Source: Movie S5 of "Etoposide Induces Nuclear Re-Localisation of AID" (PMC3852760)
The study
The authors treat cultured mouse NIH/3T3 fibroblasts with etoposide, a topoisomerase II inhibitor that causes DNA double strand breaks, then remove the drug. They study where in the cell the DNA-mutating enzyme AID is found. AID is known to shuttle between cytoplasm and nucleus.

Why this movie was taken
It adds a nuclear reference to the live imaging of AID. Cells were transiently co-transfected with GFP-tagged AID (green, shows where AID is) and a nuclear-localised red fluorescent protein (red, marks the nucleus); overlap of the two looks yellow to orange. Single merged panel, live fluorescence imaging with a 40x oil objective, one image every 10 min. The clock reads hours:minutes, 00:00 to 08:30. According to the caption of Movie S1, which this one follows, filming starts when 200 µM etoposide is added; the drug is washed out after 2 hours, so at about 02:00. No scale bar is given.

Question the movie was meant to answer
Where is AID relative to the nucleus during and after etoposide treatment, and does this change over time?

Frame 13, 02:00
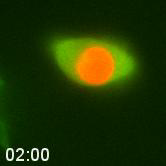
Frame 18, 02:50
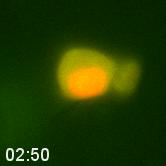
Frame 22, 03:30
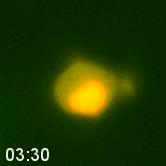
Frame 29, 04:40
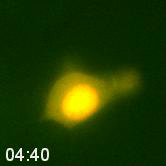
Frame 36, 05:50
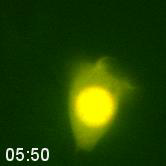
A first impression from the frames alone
The nuclear reporter escapes slowly while drug is still present, stays out for hours, then partly clears. Seen: the reporter is almost absent from cytoplasm at 00:00, is weak but clear there by 01:50 to 02:00, is strong by 02:40 to 02:50 and fills even distant processes around 04:00 to 04:20. Cytoplasm then shifts back toward AID dominance by 08:30. Known: in other cells, single interphase envelope ruptures usually reseal within minutes. Inference: this looks like a lasting pore or import defect, or repeated ruptures, with slow recovery. Newly made reporter failing to be imported could give the same picture without any hole. The marker meant only to outline the nucleus may be recording a transport disturbance that precedes AID accumulation.

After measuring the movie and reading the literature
Nuclear marker appears in cytoplasm as AID enters
In the only cell filmed with a red nuclear marker (1 of 1), the marker spread through the cytoplasm around the end of a DNA-damaging drug treatment, stayed for hours and partly cleared, over the same period in which the enzyme AID moved into the nucleus; the cause is untested.

This rests on 1 of 1 cell. The tests that would settle cause (unsaturated nuclear red, untreated NLS-Cherry cells, second cargo, tracer) cannot be run on these files.

Fibroblasts normally export AID from the nucleus and keep an NLS-Cherry reporter inside by continuous import. Movie S5 was made to show AID entering a red nucleus; it also shows red appearing in the cytoplasm.

At first, bright AID-filled cytoplasm has almost no red: 11 grey levels after blur correction against 127 green. Red climbs mainly between 01:40 and 02:50 to about 72, fills distant processes and blebs, and ends at 30, with its area-weighted total about half of peak. Bleed-through is at most about 9%, blur fell as cytoplasmic red rose, and linear scaling cannot change the ratios. The observation is real. "While drug is still present" is only partly right, as the rise straddles nominal wash-out. "Escapes" is one reading, since clipped nuclear red cannot separate escape from failed import of new protein.

AID is below cytoplasm in the nucleus until 02:00, level at about 02:20, and twice cytoplasm by 04:20. Red reaches its plateau before AID does, but both drift slightly from the first hour, so "precedes AID accumulation" holds for strong accumulation and not for onset. An earlier AID ratio of mine was faulty and is withdrawn.

Cause is inferred. AID concentrates while cytoplasmic red stays at plateau, which free mixing alone would not give, so weakened active transport is my first choice, at about 45%. Stress is known to collapse Ran and block classical import, and the authors suggest Crm1 inhibition. Rupture or pore leak remains close behind: the nucleus flattens after 02:00, binding could hold AID inside, and 10-minute frames miss short events. New reporter synthesis is possible without an untreated control. Evidence against a general effect: in lymphoma cells etoposide did not significantly move AID, and agents that did left GFP alone unaffected.

The paper gives S5 one sentence and does not report marker spread; all seven figures were viewed and none shows the marker. Movies S1-S4 have no red (0 of 4 testable); some cells pass through an even-AID stage.

Stress-induced loss of nuclear compartmentation in mouse fibroblasts is known, as is rupture after DNA damage. What remains new is the coincidence with AID entry in one etoposide-treated cell. It is worth a controlled repeat because it offers a less specific reading of AID entry, but it does not overturn the paper's conclusion that AID is nuclear.

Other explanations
All rest on 1 cell.
1. Lasting or repeated envelope rupture, or pore leak from DNA damage, early apoptotic signalling or an arrested late-G2/prophase-like state (about 33%). For: known after DNA damage; nucleus flattens (eccentricity 0.24 at 02:00, 0.67-0.70 at 02:40-03:00); surface blebs; nuclear-AID cells are late G2. Against: no one-frame step and no red nuclear bleb seen at 10 min; red rise begins before flattening; AID concentrates during the plateau; cell stays motile. Not excluded.
2. Newly made reporter outrunning import, or ordinary variation in an overexpressing transient transfectant (about 18%). For: whole-frame red rises 449 to about 680, a lower bound because clipped; no untreated marker control. Against: partly reverses, and coincides with the AID shift.
3. Imaging artefact: bleed-through, blur, scaling, cell thickness (about 4%). Tested; fails.

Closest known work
Nearest: PMC7184752 (opened, passages), review. Same: stressed mouse embryonic fibroblasts, including DNA-damaging drugs, release nuclear proteins to cytoplasm; early caspase-independent leak with Ran and importin redistribution. Differs: cisplatin, camptothecin, doxorubicin, staurosporine, 15-24 h in the cited examples, apoptotic setting, no AID, no recovery after a 2 h pulse.
PMC13025569 (opened, passages), review: DNA damage causes envelope rupture, partly through ATR. No AID. Primary paper by Kovacs not opened.
PMC9857240 (opened, passages): oxidative and heat stress collapse Ran and misplace importins. Different stress, no AID.
PMC6411215 (opened, passages): AID nuclear pulses of about 30 min with red mKO2-CDT1; no marker leak in passages read.
PMC4914351 (opened, passages): H2O2 and MMS make AID nuclear in lymphoma cells, GFP alone unaffected; etoposide has no significant effect on localisation. This argues for an AID-specific route there and against a general etoposide effect.
Left as new: only the coincidence, in one etoposide-treated fibroblast, of NLS-reporter spread with AID entry.

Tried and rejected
- Bleed-through, nuclear blur and linear scaling as the source: rejected.
- My earlier perinuclear-median AID ratio: withdrawn. It reads 1.32 at 00:00 and 1.86-1.97 at 02:10-02:20, when the nucleus is darker than or level with cytoplasm, because the ring meets the cell edge. Replaced by a check.
- Earlier claim that red leads AID by 30-40 min: withdrawn as a firm lead. It compared red onset with AID equality, not onset with onset; AID also drifts up early.
- Nuclear red loss, from core brightness or halo: clipped, or near noise (4-12 levels far away), or focus-dependent; not used.
- Total red as a synthesis test: clipped.
- Marker in S1-S4: no red channel.
- Literature searches for etoposide blocking import of an NLS reporter: no direct match.

